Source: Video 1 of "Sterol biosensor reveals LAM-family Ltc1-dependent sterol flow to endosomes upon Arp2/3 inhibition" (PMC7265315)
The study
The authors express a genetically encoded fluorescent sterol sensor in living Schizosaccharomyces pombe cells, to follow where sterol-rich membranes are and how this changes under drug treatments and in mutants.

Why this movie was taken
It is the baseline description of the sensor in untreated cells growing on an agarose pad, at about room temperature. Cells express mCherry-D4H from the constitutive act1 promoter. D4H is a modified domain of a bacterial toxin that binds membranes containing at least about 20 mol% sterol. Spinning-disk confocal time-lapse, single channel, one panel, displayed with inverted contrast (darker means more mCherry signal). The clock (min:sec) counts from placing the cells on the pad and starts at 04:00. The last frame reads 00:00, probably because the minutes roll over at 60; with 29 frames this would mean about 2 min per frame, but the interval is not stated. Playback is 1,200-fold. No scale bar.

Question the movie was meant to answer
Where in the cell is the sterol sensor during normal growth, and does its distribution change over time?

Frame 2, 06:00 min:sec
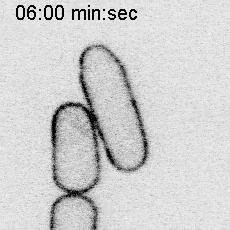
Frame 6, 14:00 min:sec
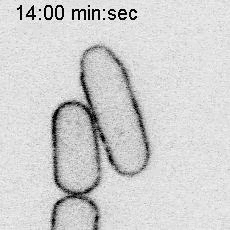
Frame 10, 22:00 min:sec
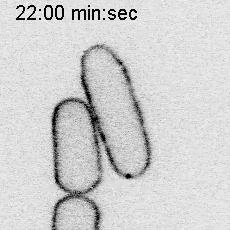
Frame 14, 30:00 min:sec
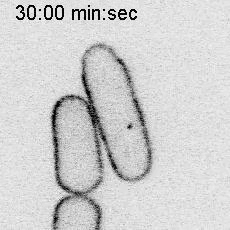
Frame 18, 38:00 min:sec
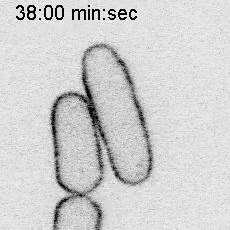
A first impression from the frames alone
Sterol-rich shoulders travel with a sterol-poor growing tip and leave a poor stretch behind. Seen: the lower pole advances by about 0.6 of a cell width while its apex stays D4H-poor. Rich shoulders keep roughly the same distance behind the apex. The outer flank between shoulder and mid-flank patch is fairly continuous early on and becomes a distinct poor zone by about frames 21-26. Known: filipin work in fission yeast reports sterol at growing tips, and tip secretion with retrieval around it can drive membrane flow. Inference: accessible sterol behaves like a collar positioned by the growth zone, not a cap. Possible causes are removal or occlusion of sterol at the secretory apex, delivery of membrane below the D4H threshold, or flow that piles sterol up where endocytosis occurs. The poor zone suggests sterol is lost from, or not retained by, membrane once the collar has passed. It is one cell in one optical section, so the generality is unknown.

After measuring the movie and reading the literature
Sterol sensor bands follow a growing cell tip
In one growing fission yeast cell, two bands of high sterol-sensor signal behind a dim growing tip ended the hour about as far from the tip as they began, and the side wall they had covered lost about half its signal; a second growing tip kept its band but left no such gap.

Fission yeast grows at its poles. A membrane patch should therefore either stay with old wall as the pole moves away or keep its place relative to the pole. The first reader proposed that sterol-rich shoulders do the second and leave a poor stretch behind.

The tests that would show why cannot be run here: there is no z-stack, total-membrane marker or growth marker. What can be tested is position. I outlined the longer cell in all frames and read the cortex from the apex and from the steady upper pole. The lower pole advances about 25 px, 0.6 of a width. The apex stays at 0.6-0.7 of shoulder signal. Near the tip, early and late patterns match with almost no shift, whereas the mid-flank pattern falls 17 px behind for 23 px of advance. Wall first covered by a shoulder drops from 940 to about 550 on the left and from 821 to 398 on the right; wall nearer the new tip rises from about 500 to 850 and 726. The mid-flank patch is unchanged. The poor stretch is thus on both flanks, which the first reader had not noted.

The count is small. The full pattern is in 1 of 2 measurable growing poles. The short cell's free shoulder also keeps place with its tip, but no poor stretch follows. None of four other movies repeats it, and none is a fair test.

Several results weaken the wider reading. The outer shoulder blurs in about frames 6-17 and may re-form rather than glide. Some wall windows change little or unevenly. The non-elongating upper pole is dim too, with brighter wall behind it, so a dim cap with shoulders does not by itself mark growth.

The source paper, the nearest work, reports slight depletion at growing poles and a mean wild-type tip/side ratio near 0.9. In the figures opened (1, 5, 8) and passages read it does not describe moving shoulders or a gap behind them. A review argues that lipids should mix too fast for such a pattern, and in Candida the same sensor marks the apex. One key membrane-flow paper could not be opened.

I conclude that the pattern is real in this cell and is probably positioned by the moving pole. Secretion with retrieval, sterol withdrawal by Ltc1 at ER contacts, altered sensor access, and slow focus drift all remain untested.

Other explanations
1. Static patches on old wall: rejected for this cell; wall 112-122 px loses about half on both sides, 142-152 px gains, 78-98 px is unchanged. Below 0.05.
2. Slow focus or tilt drift through a patchy surface: not excluded without a z-stack. For: the poor zone is in 1 of 2 poles and (c) above is uneven. Against: bilateral, gradual, local, bright wall on both sides of it, stable total signal. About 0.15.
3. Pole shape or membrane amount making any apex look dim: the non-elongating upper pole is dim too. Against: by eye GFP-RitC is bright round the pole in Fig 1E (one cell; the paper says RitC fully colocalises). It could explain the cap, not the new gap on straight flank. About 0.15 for the cap.
4. Shoulder dissolves and re-forms nearer the tip instead of travelling: fits the outer side in frames 6-17, not the left shoulder. About 0.4 for the outer side.
5. Neighbour contact adding signal on the left: resolved separately at the left gap site, and the outer side is free. Below 0.05.
6. Changed D4H access with constant sterol: not distinguishable; sphingolipid levels change D4H at tips and septa (PMC10578601). About 0.25.

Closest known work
Nearest: PMC7265315 (source, opened): same probe, same movie, D4H depletion at growing poles and tip/side ratios. Left as new: shoulders that keep place with the advancing apex (2 of 2 poles) and a poor zone on the wall left behind (1 of 2).
PMC10078680 (opened, review): polarised secretion and membrane flow deplete slow proteins at tips; argues lipids mix almost at once, with domains a possible exception.
PMC11437197 (opened): flow-depleted Cdc42 GAPs at S. pombe poles; proteins, no sterol result in the passages searched. Its key reference, Gerganova et al. 2021 (PMC8448446), could not be opened.
PMC10578601 (opened): D4H at tips and septa rises in css1-3 and falls with aureobasidin A; no growth-tracking pattern.
PMC10746211 (opened): D4H in Candida albicans is enriched at the growing apex, the opposite pattern.
PMC12387980 (title and abstract only): subapical endocytic collar in Neurospora; similar geometry, endocytic patches, not sterol.

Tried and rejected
Short cell, upper pole: free-side shoulder keeps its place (shift -2 to 1 px, r 0.89-0.97, over 16 px elongation) while late mid-flank lags 8-11 px; apex 813 to 641, shoulder 1223 to 1119, wall behind does not become poor and brightens at 50 px (763 to 940). Early mid-flank shifts there are -8 px, the scan limit, and its right side, which touches the longer cell, gives erratic shifts; not trusted. That its upper end does all the growing is inferred. A simpler row/column estimate gave falling pole signal and a steady shoulder.
Outer-shoulder edge by threshold was noisy. V6 cells grow too little; V3 shifts ranged from -8 to 25 px because of dots. V2 and the V7 file were unsuitable. Searches for sterol collars or D4H at tips found no match; search covers open papers only.

